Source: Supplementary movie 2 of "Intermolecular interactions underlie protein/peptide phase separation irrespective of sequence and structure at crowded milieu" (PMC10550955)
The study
The authors take 23 proteins and short polypeptides of varied sequence and structure, mix them in vitro with or without the molecular crowder polyethylene glycol (PEG-8000), and test whether, and under what conditions, they separate from solution into condensates and what material properties any condensates have.

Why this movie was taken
It belongs to the tests of the physical properties of the condensates, here for ubiquitin (Ub), a small protein. No cells are present: it is purified protein on a glass slide under a coverslip. The usual mixture is 20 mM sodium phosphate buffer, pH 7.4, with 10% PEG-8000, kept at 37 °C; the exact mixture and protein concentration for this movie are not stated. Single grey panel that looks like differential interference contrast (DIC), in which shading shows optical relief, not a fluorescent marker. The round bodies are what the paper calls condensates. A clock in seconds is printed at top left, from 0 s to 16 s. Imaging in the study used a 63X oil objective; no scale bar is visible in the frames seen.

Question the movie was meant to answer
How do the ubiquitin condensates behave over time, singly and in relation to their neighbours?

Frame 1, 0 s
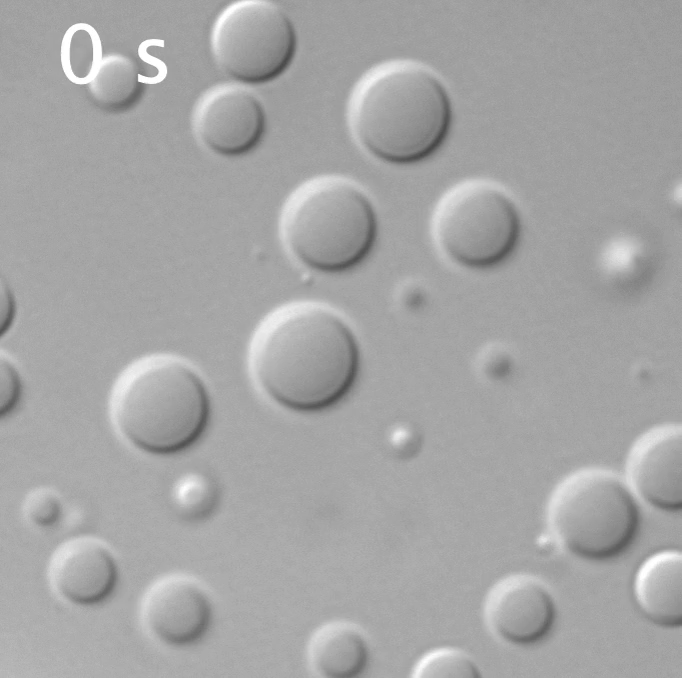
Ubiquitin, a compact 76-residue protein best known as a tag joined to other proteins, has here separated from solution into condensates without cells, partner proteins or an energy supply. If the usual mixture was used, PEG supplies the drive: it takes up volume and binds water, making protein-protein contact more favourable, so ubiquitin collects in a dense phase that coexists with a dilute one. Ubiquitin is tightly folded with only a short flexible tail, so such condensation would not need a long disordered chain.

Separation is already well advanced at 0 s. Many bodies have circular outlines and smooth, even interiors, and their relief in DIC fits a phase optically denser than its surroundings. Roundness suggests that interfacial tension has minimised their surface, as in a liquid, but a droplet that hardened after rounding would look the same. Sizes vary widely, probably from different histories of growth and merging, and the blurred small bodies lie at other depths, so some may still be suspended.

The movie tests whether neighbours that meet will fuse and relax to one sphere, stick as a cluster, or stay apart. Two pairs, near the top and at the lower right, appear to touch or nearly touch yet keep separate outlines; a depth difference could explain that. The two large central condensates are still clearly apart.

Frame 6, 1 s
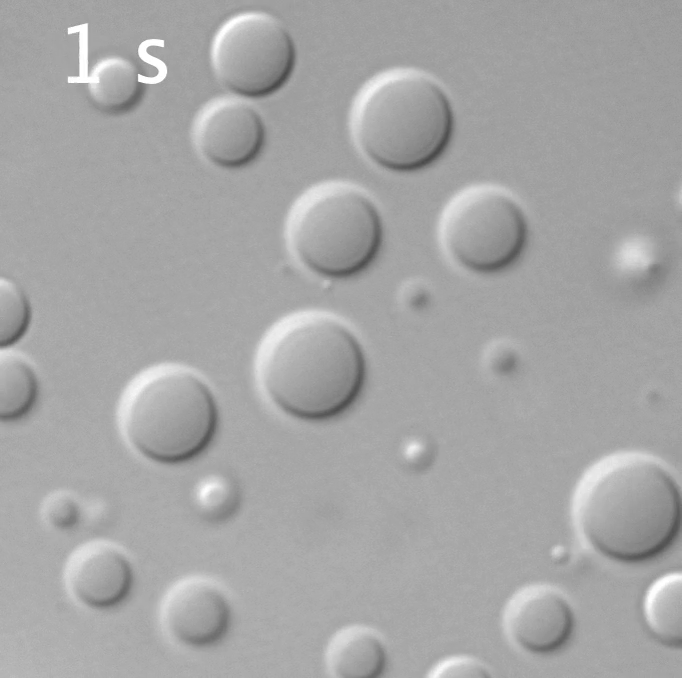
Two ubiquitin condensates at the lower right have fused and already relaxed to a single, nearly circular body within about 1 s, so the dense phase in them flows like a liquid. Once the thin layer of dilute solution between them drains and a bridge forms, interfacial tension probably pulls protein into the neck until surface area is smallest, with internal viscosity setting the pace. The product is only about a quarter wider than the parent lying fully in view, close to what two spheres pooling their volume would give, so merging alone can account for its size. The neck falls between frames, so 1 s is an upper limit on the relaxation time.

Lying close together is evidently not enough: the upper pair still keeps two outlines, perhaps because a gap or film too thin to see remains, or because they sit at different depths. Many condensates also drift together by unequal amounts, probably carried by flow, so these are not firmly pinned to the glass.

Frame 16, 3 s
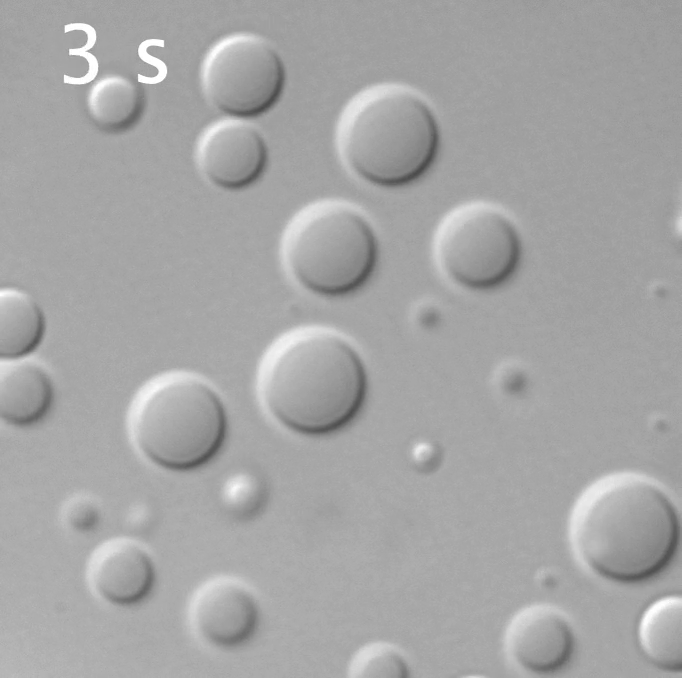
No fusion is visible among the in-focus ubiquitin condensates over these 2 s, so collisions, or the draining that follows them, probably limit merging more than internal flow does: the earlier pair relaxed within about 1 s. The larger condensates keep their diameters and round outlines, so growth by uptake from the dilute phase, or exchange between droplets, is too slow to detect here.

Uneven drift does the mixing. The left-hand large condensate closes on the biggest central one, and the pair at the left edge comes into apparent contact. The upper pair turns about its shared axis while staying close and unfused. That fits a persisting dilute film between two droplets, or an adhesive contact, though a depth offset remains possible.

Two blurred small bodies at the lower left slide apart, so their earlier overlap was not a bond. One blurred body at the right disappears, perhaps leaving the focal depth or merging unseen.

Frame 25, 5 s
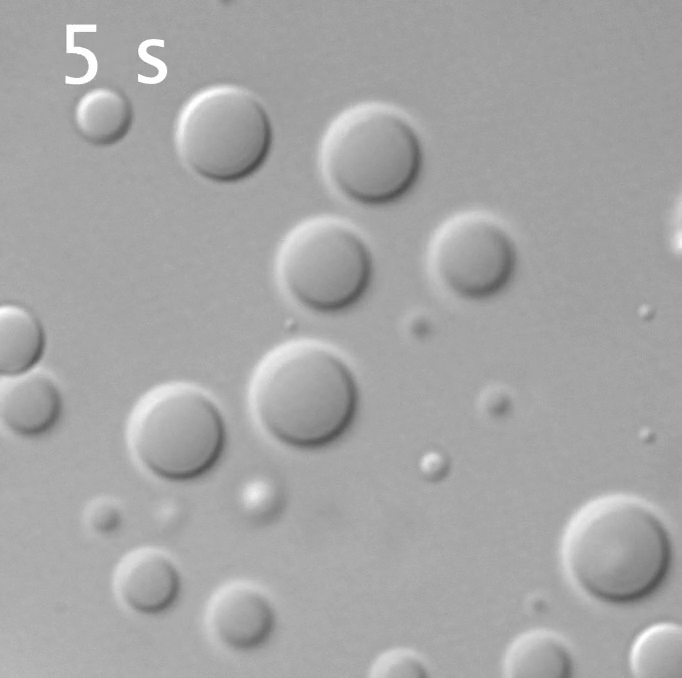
The upper pair of ubiquitin condensates, which stayed unfused through the previous notes, has now merged into one droplet that is already round by 4 s. The dense phase therefore relaxed again within about 1 s, after at least 3 s in which the parents lay close together. Their rims were nearest at 3 s, just before merging, so slow approach may explain the wait as well as thinning and rupture of the dilute film between them. Fusion makes a lasting depth offset or a hardened surface unlikely as the reason for their delay. The product's diameter closely matches the parents' pooled volume, and its shape stays steady from 4 to 5 s.

The left-edge pair still keeps two outlines as one member shifts around the other; a film or a depth difference could explain this. The two large central droplets drift closer without touching. A faint spot shifts across the large lower-right condensate, perhaps a small droplet passing above or below rather than an internal inclusion.

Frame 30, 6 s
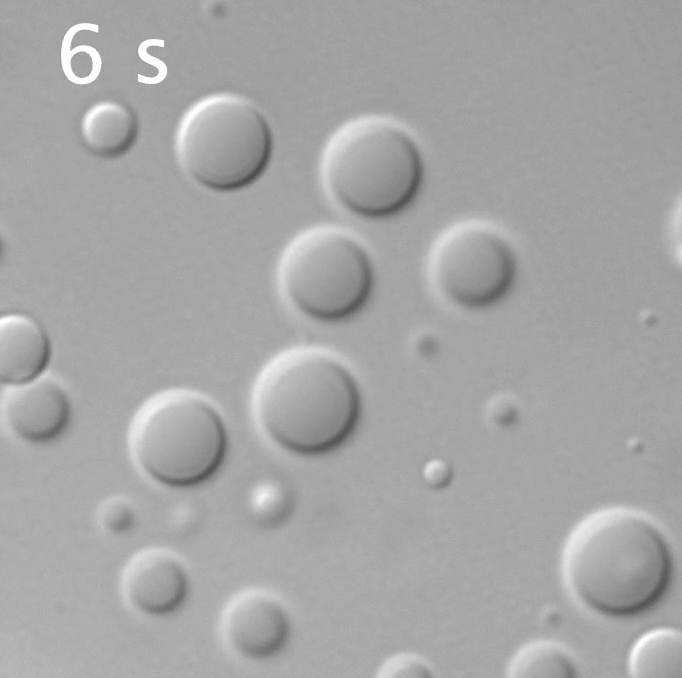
Ubiquitin condensates spend this second being transported rather than merging: none of the larger ones visibly fuses, and all stay round and unchanged in size. The recently fused upper droplet thus shows no further reshaping, as expected once interfacial tension has minimised its surface.

At the left edge, the pair moves together and its outlines now overlap slightly, yet each rim stays distinct. Because one rim is sharper than the other, the two probably lie at different depths, though a persisting film remains possible.

Neighbours move unevenly: the large lower-right condensate nears the one below it, while two mid-sized droplets at the lower left separate. Flow that varies with height, or differing drag near the glass, could explain this. The faint spot again shifts across the large lower-right condensate, favouring a droplet at another depth. A tiny droplet above the biggest central one fades to a smudge near its rim; it may be merging or leaving focus.

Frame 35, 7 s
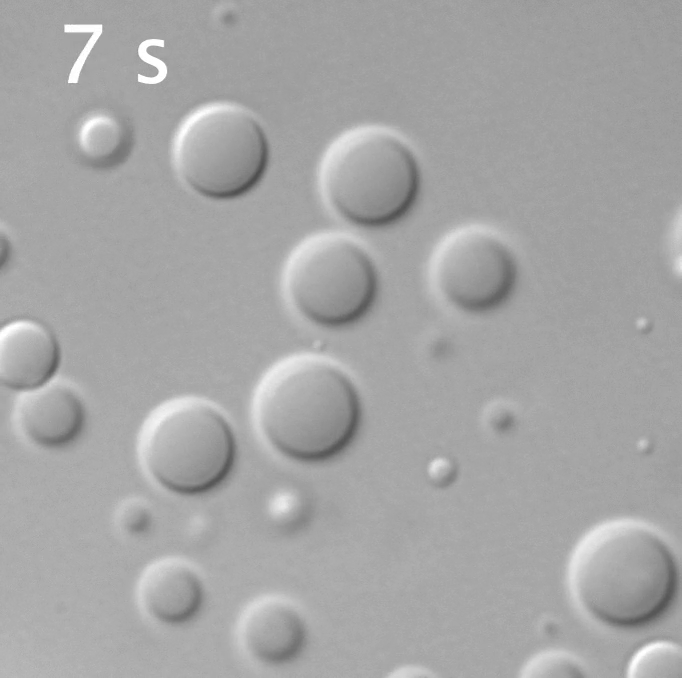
Ubiquitin condensates are still being carried together rather than fusing: the larger ones keep their round outlines and sizes, while the gap between the two big central droplets narrows. The large upper droplet to the right of the recently fused one also nears the mid-sized droplet below it, still without contact. Droplets at the lower left move rightward while the recently fused droplet and its small neighbour at the upper left move slightly leftward, so the carrying flow probably shears or turns locally, which would bring slow and fast neighbours together.

The left-edge pair travels and turns slightly with nearly unchanged spacing and two distinct rims. Shared motion fits weak adhesion or a persisting dilute film, but nearby droplets in the same flow at slightly different depths would do the same.

A tiny droplet is again sharp between the central condensates, so the smudge at 6 s was probably a droplet out of focus rather than one merging. The small upper-left droplet changes contrast and looks narrower, more likely from moving in depth than from dissolving.

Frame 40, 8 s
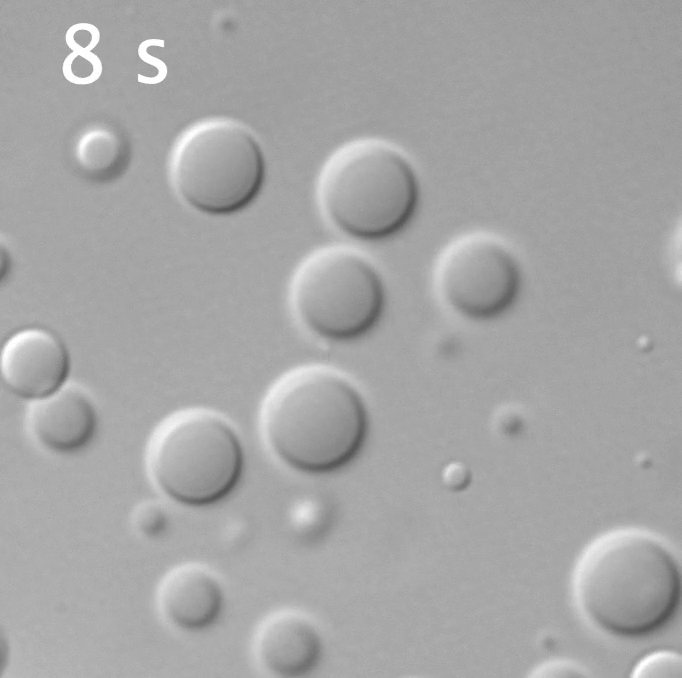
Ubiquitin condensates are again carried along without visible fusion, and this second shows more clearly how the flow brings neighbours together. Below the left central droplet, the faintest blurred body travels more than twice as far as the large sharp droplets beside it, and the brighter blurred one nearly twice as far. Such differences within one neighbourhood favour flow that varies with depth, although larger droplets could also be slowed by the nearby glass.

Approach is not steady: the two big central droplets move together and their gap stops closing. A small blurred droplet instead nears the rim of the left one, but its blur suggests it may be passing at another depth. The left-edge pair turns further at almost constant spacing, both rims intact, so fusion remains delayed there.

The tiny droplet above the biggest central one blurs again, now near the rim of the droplet above it. Wetting that droplet's surface or leaving focus would look alike.

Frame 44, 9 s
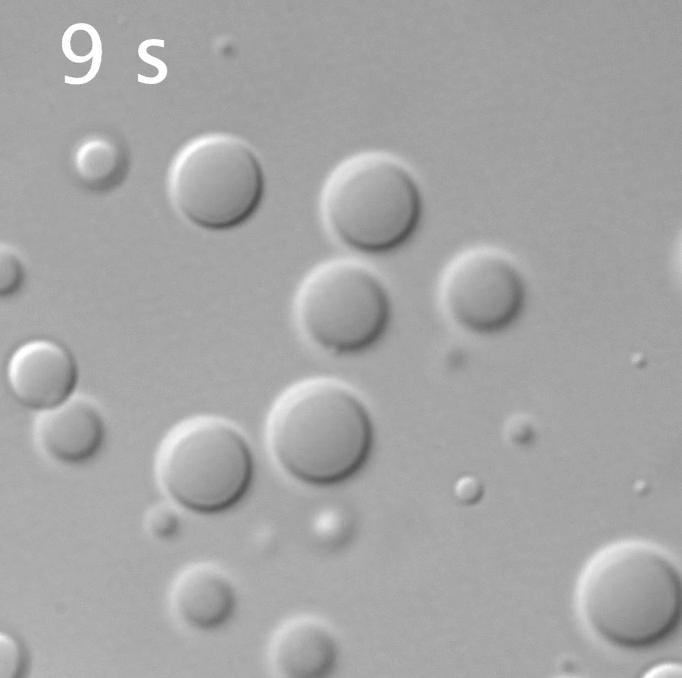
The tiny ubiquitin droplet has now reached the lower rim of the mid-sized condensate above the biggest central one. It closes the small gap seen at 8 s and shows as a nick in that rim. This favours contact over simply leaving focus, perhaps the start of merging, but a droplet passing above or below could project the same mark. If it merges, it would add too little protein to widen the larger droplet measurably.

Elsewhere the condensates are carried without visible fusion. The flow curves: upper droplets move down the field while those at the lower left move mainly sideways, so the gap between the two big central droplets narrows again, and the small blurred droplet presses closer to the left one. The faint bodies beneath again travel fastest, supporting flow that varies with depth.

The left-edge pair keeps both rims and, unlike before, barely turns. The large upper droplet and the mid-sized one below it almost keep their spacing, so being close has still not been enough for either pair to fuse.

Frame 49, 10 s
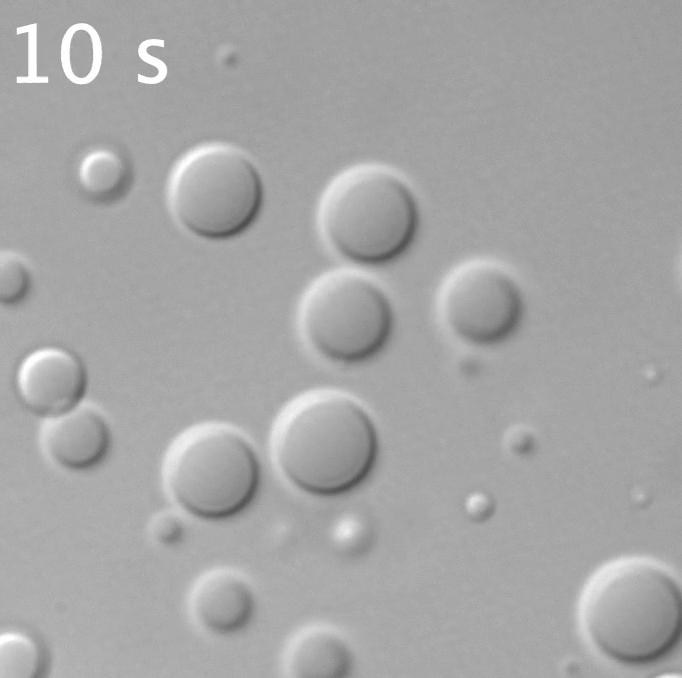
Ubiquitin condensates are still being brought together without visible fusion. The two big central droplets close a little more of their gap, and the large upper droplet draws nearer to the mid-sized one beneath it. All keep round outlines and nearly steady sizes, so transport, and perhaps film drainage once droplets meet, probably still set the pace of merging.

The tiny droplet's nick at the mid-sized condensate's lower rim is gone, leaving at most a faint smudge just outside a smooth outline. It may have been absorbed, but a droplet moving out of focus would look the same, so the 9 s hint of merging remains unproven.

The left-edge pair now overlaps slightly more in projection, with both rims still traceable. That favours different depths over a film between droplets lying side by side, although early fusion is not excluded.

The small blurred droplet beside the left central one keeps pace with it, while other blurred bodies nearby travel about twice as far. This fits weak adhesion, or simply a shared layer of slower flow.

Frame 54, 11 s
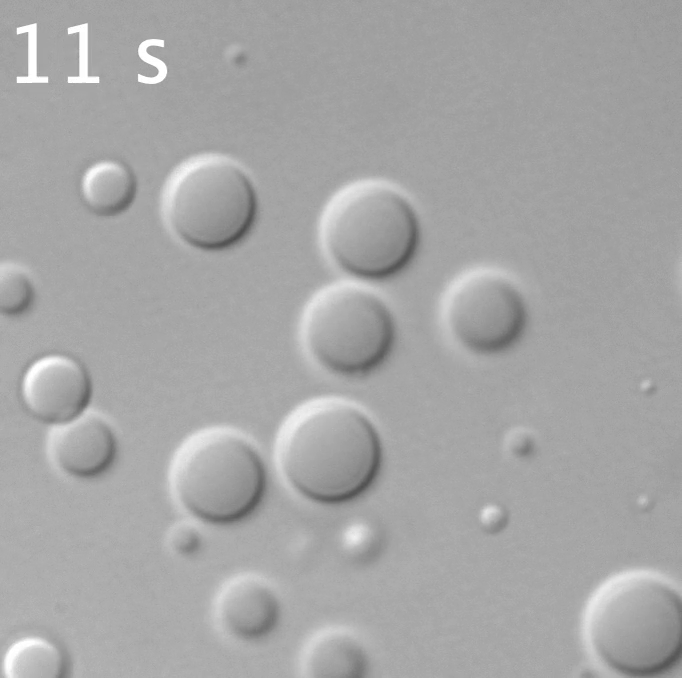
Ubiquitin condensates are being pushed closer by converging flow, but none of the larger ones visibly fuses. Droplets higher in the central column move down faster than those below, so the mid-sized one closes noticeably on the biggest central one, while the large upper droplet closes on the mid-sized one in turn, both rims intact. All stay round and nearly steady in size. A narrow strip probably still separates these rims, so slow approach alone could explain why they have not merged.

The small blurred droplet beside the left central one now travels more than twice as far, sliding under its rim at nearly constant centre distance. That weakens the firm adhesion suggested at 10 s; it may slip along a film, or simply pass at another depth.

The left-edge pair keeps nearly the same spacing and both rims, so the overlap seen at 10 s has not progressed toward fusion. The small upper-left droplet sharpens and looks wider again, supporting movement in depth rather than dissolution. One small droplet on the right barely moves while its neighbour drifts, perhaps because it lies close to the glass.

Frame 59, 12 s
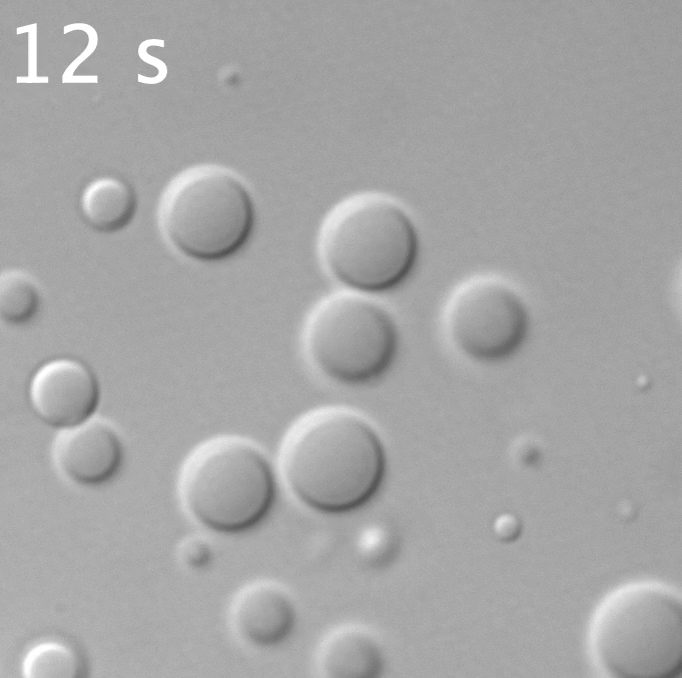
The two big central ubiquitin condensates have now been carried almost into contact: the sliver of dilute solution between them roughly halves in width. Both keep circular outlines with no flattening or neck, so no bridge has formed; a thin layer of dilute solution probably still separates them, if they lie at the same depth.

The large upper droplet also presses closer to the mid-sized one beneath it, with two rims intact. Their rims come into apparent contact only now, after drawing together over many seconds, so how long contact must last before fusion cannot yet be judged. The mid-sized droplet now moves down with the biggest central droplet, so the approach noted at 11 s has paused.

The small blurred droplet beneath the left central one moves faster and pulls slightly away, which further weakens the case for adhesion. On the right, a tiny droplet blurs and shifts leftward while a larger neighbour moves rightward. Brownian motion, or opposing flow at another depth, could explain this.

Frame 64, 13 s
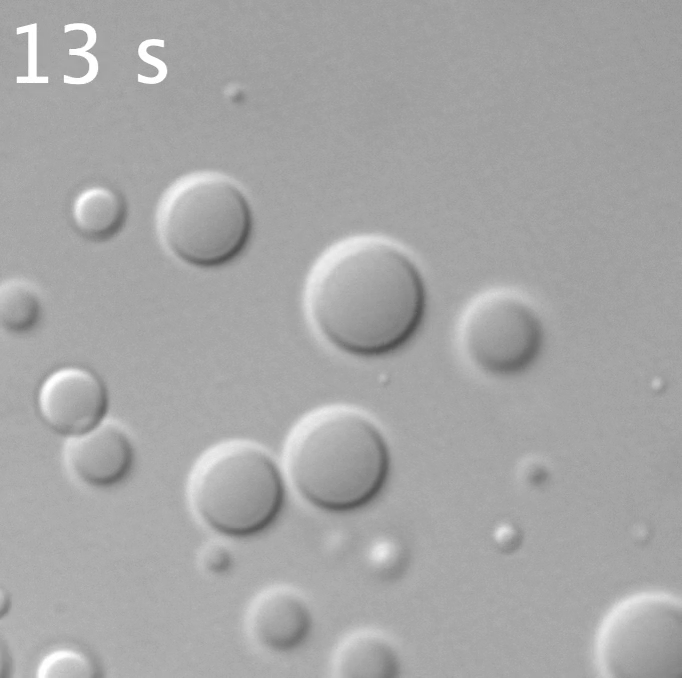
The large upper ubiquitin droplet has now merged with the mid-sized one beneath it, giving a single round condensate about as wide as their pooled volume predicts. Both parents had been separate, unmerged droplets since 0 s. Drift closed the gap between them over about 12 s, with apparent contact only about a second earlier, yet bridging and rounding fit within 1 s. This repeats the slow approach and fast relaxation of a liquid. The lower parent was blurrier, so the two probably touched obliquely across a modest depth difference.

Drawing into one sphere pulls the lower edge upward, widening the gap to the big central droplet beneath. A tiny droplet appears in the vacated space. A faint bump at that rim at 11 s suggests it had been carried along above or below the parent rather than absorbed, although one shed during fusion is possible.

The two big central droplets now nearly or just touch, with both outlines circular and no neck. The left-edge pair overlaps more, still with two rims, favouring different depths.

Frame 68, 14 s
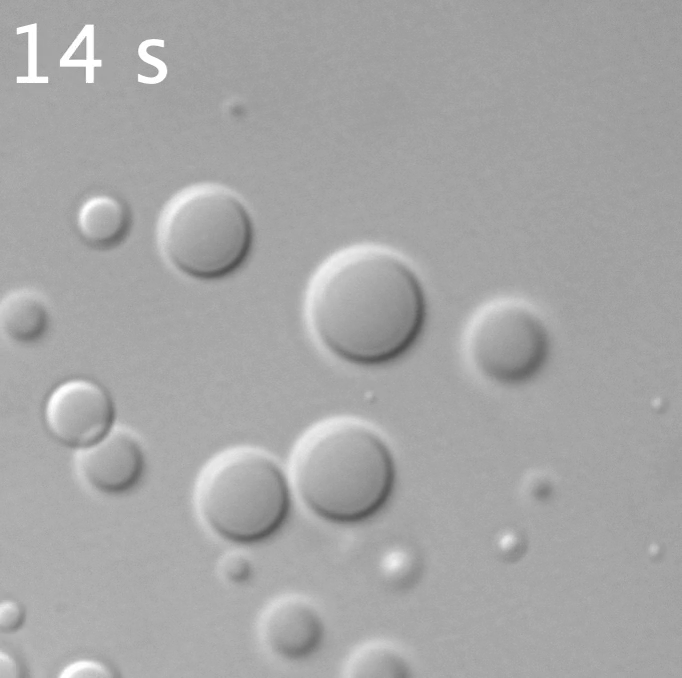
The large ubiquitin condensate at the lower right, itself a fusion product, is abruptly gone from the field within 1 s, leaving no outline or neck. Drift cannot explain this: it would have to travel nearly its own diameter, and no other droplet moves nearly that far. Fusion with a droplet just outside the field would pull its protein away, but a similar-sized partner would leave part of the product in view. Only one about twice as wide or more, larger than any seen here, could draw it out completely. It may instead have spread on the glass or joined dense phase at another depth; the event itself was not seen.

The two big central droplets stay at or near contact, their rims creeping only slightly closer, without neck or flattening. The merged droplet above them stays round and steady in size, so its shape had already settled at 13 s.

The left-edge pair turns a few degrees, and both rims can now be traced through a lens-shaped overlap, strengthening the case for different depths. The tiny droplet moves leftward against its neighbours' drift, so it is free, probably jostled by Brownian motion or in another flow layer.

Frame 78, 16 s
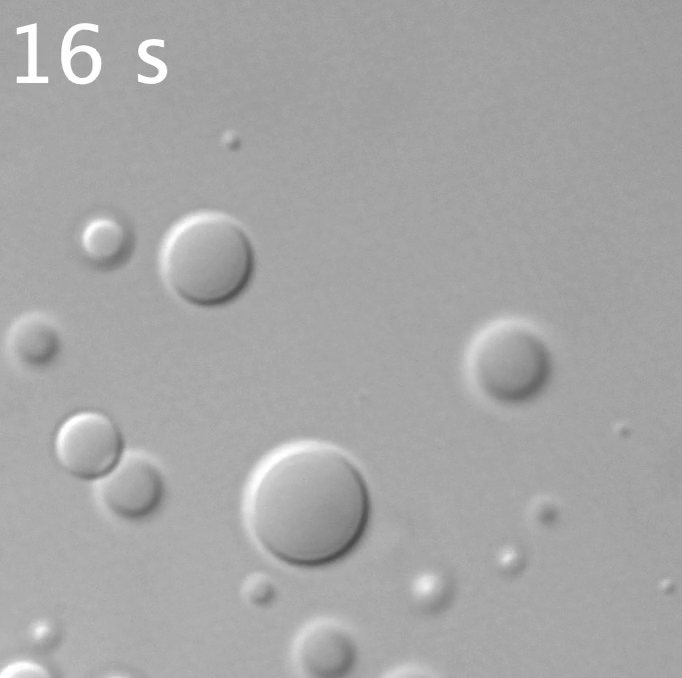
The two big central ubiquitin condensates have fused, with rounding complete within the last second. They had lain at or near contact for about 2 s, their rims still creeping closer until 15 s. The product's width matches their pooled volume and it sits at their shared centre of mass, allowing for drift. Slow approach and fast relaxation therefore hold for the largest visible fusion too; a draining film may add to the wait, but the dense phase clearly stays liquid.

The condensate that formed above them by 13 s also vanishes between 15 and 16 s, although it was sharp and well inside the field. The new droplet is too small and too low to contain it: with that protein added it would be about a quarter wider. Its right-hand neighbour and the merged droplet at the upper left have not grown either. It may have wetted the glass and spread into a film too thin to give relief, or joined dense phase at another depth; neither is visible. The 14 s disappearance may have the same cause.

The left-edge pair turns and overlaps slightly less, so its members remain separate.

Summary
Ubiquitin has already separated into dense condensates in a dilute solution at 0 s. If the usual mixture was used, PEG crowding probably drives this. Interfacial tension makes the condensates round, and uneven flow carries them together.

Four fusions of larger droplets are seen between frames: at the lower right by 1 s, the upper pair by 4 s, two droplets in the upper centre by 13 s, and the two big central ones between 15 and 16 s. Each product is round within about 1 s, with a size close to its parents' pooled volume. In the last three, the parents lay close together for seconds and their rims were nearest in the last frame before fusion, so slow approach sets much of the pace.

The parents of the 13 s product are both separate at 0 s. The 4 s product drifts at the upper left, unfused again, to 16 s. The other two merged droplets then seen vanish, the lower-right one by 14 s and the upper-central one between 15 and 16 s.

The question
Singly, ubiquitin condensates stay round, keep nearly steady sizes and drift freely. Together, some neighbours fuse and relax to one sphere within about 1 s, as liquid droplets do. Comparing 0 with 5 s shows the lower-right and upper fusions; comparing 12 with 16 s shows the big central one, and the frame at 13 s the upper-central one.

The movie answers clearly that these condensates can coalesce like liquids. It answers only partly how fast and how reliably. Necks fall between frames, no scale is visible, and depth is uncertain. The left-edge pair stays separate from 3 to 16 s, probably because its members lie at different depths. Whether a merged droplet can fuse again was not shown.

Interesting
1. Two merged condensates disappear, at the lower right by 14 s and well inside the field by 16 s. Both may have wetted the glass and spread, or joined dense phase at another depth. I am confident that the second vanished but unsure why. The first could have left by off-field fusion only with a partner about twice as wide or more. Fluorescent ubiquitin, confocal side views and differently coated glass would distinguish these.

2. Neighbours lie close for seconds before fusing, but apparent contact itself lasts at most about 2 s before the last three fusions. A draining dilute film, perhaps stabilised by surface charge, could add a delay; in other condensates, higher surface charge is expected to resist fusion [PMC11053090]. In the paper's albumin movie, one pair keeps a constant near-contact spacing for about 2 s before fusing. Confidence in a delay for ubiquitin is low, because the rims are still approaching and depth offsets mimic contact. Optical tweezers with fast imaging, at varied salt and pH, would measure delay and relaxation separately.

3. Condensates coarsen visibly by merging, while no unmerged droplet clearly grows. Some outlines narrow by several per cent as they blur, which fits moving out of focus better than dissolving. Exchange through the dilute phase may be slow, but 16 s is short, so confidence is low. Long tracking of isolated droplets, plus photobleaching of whole droplets, would test it.

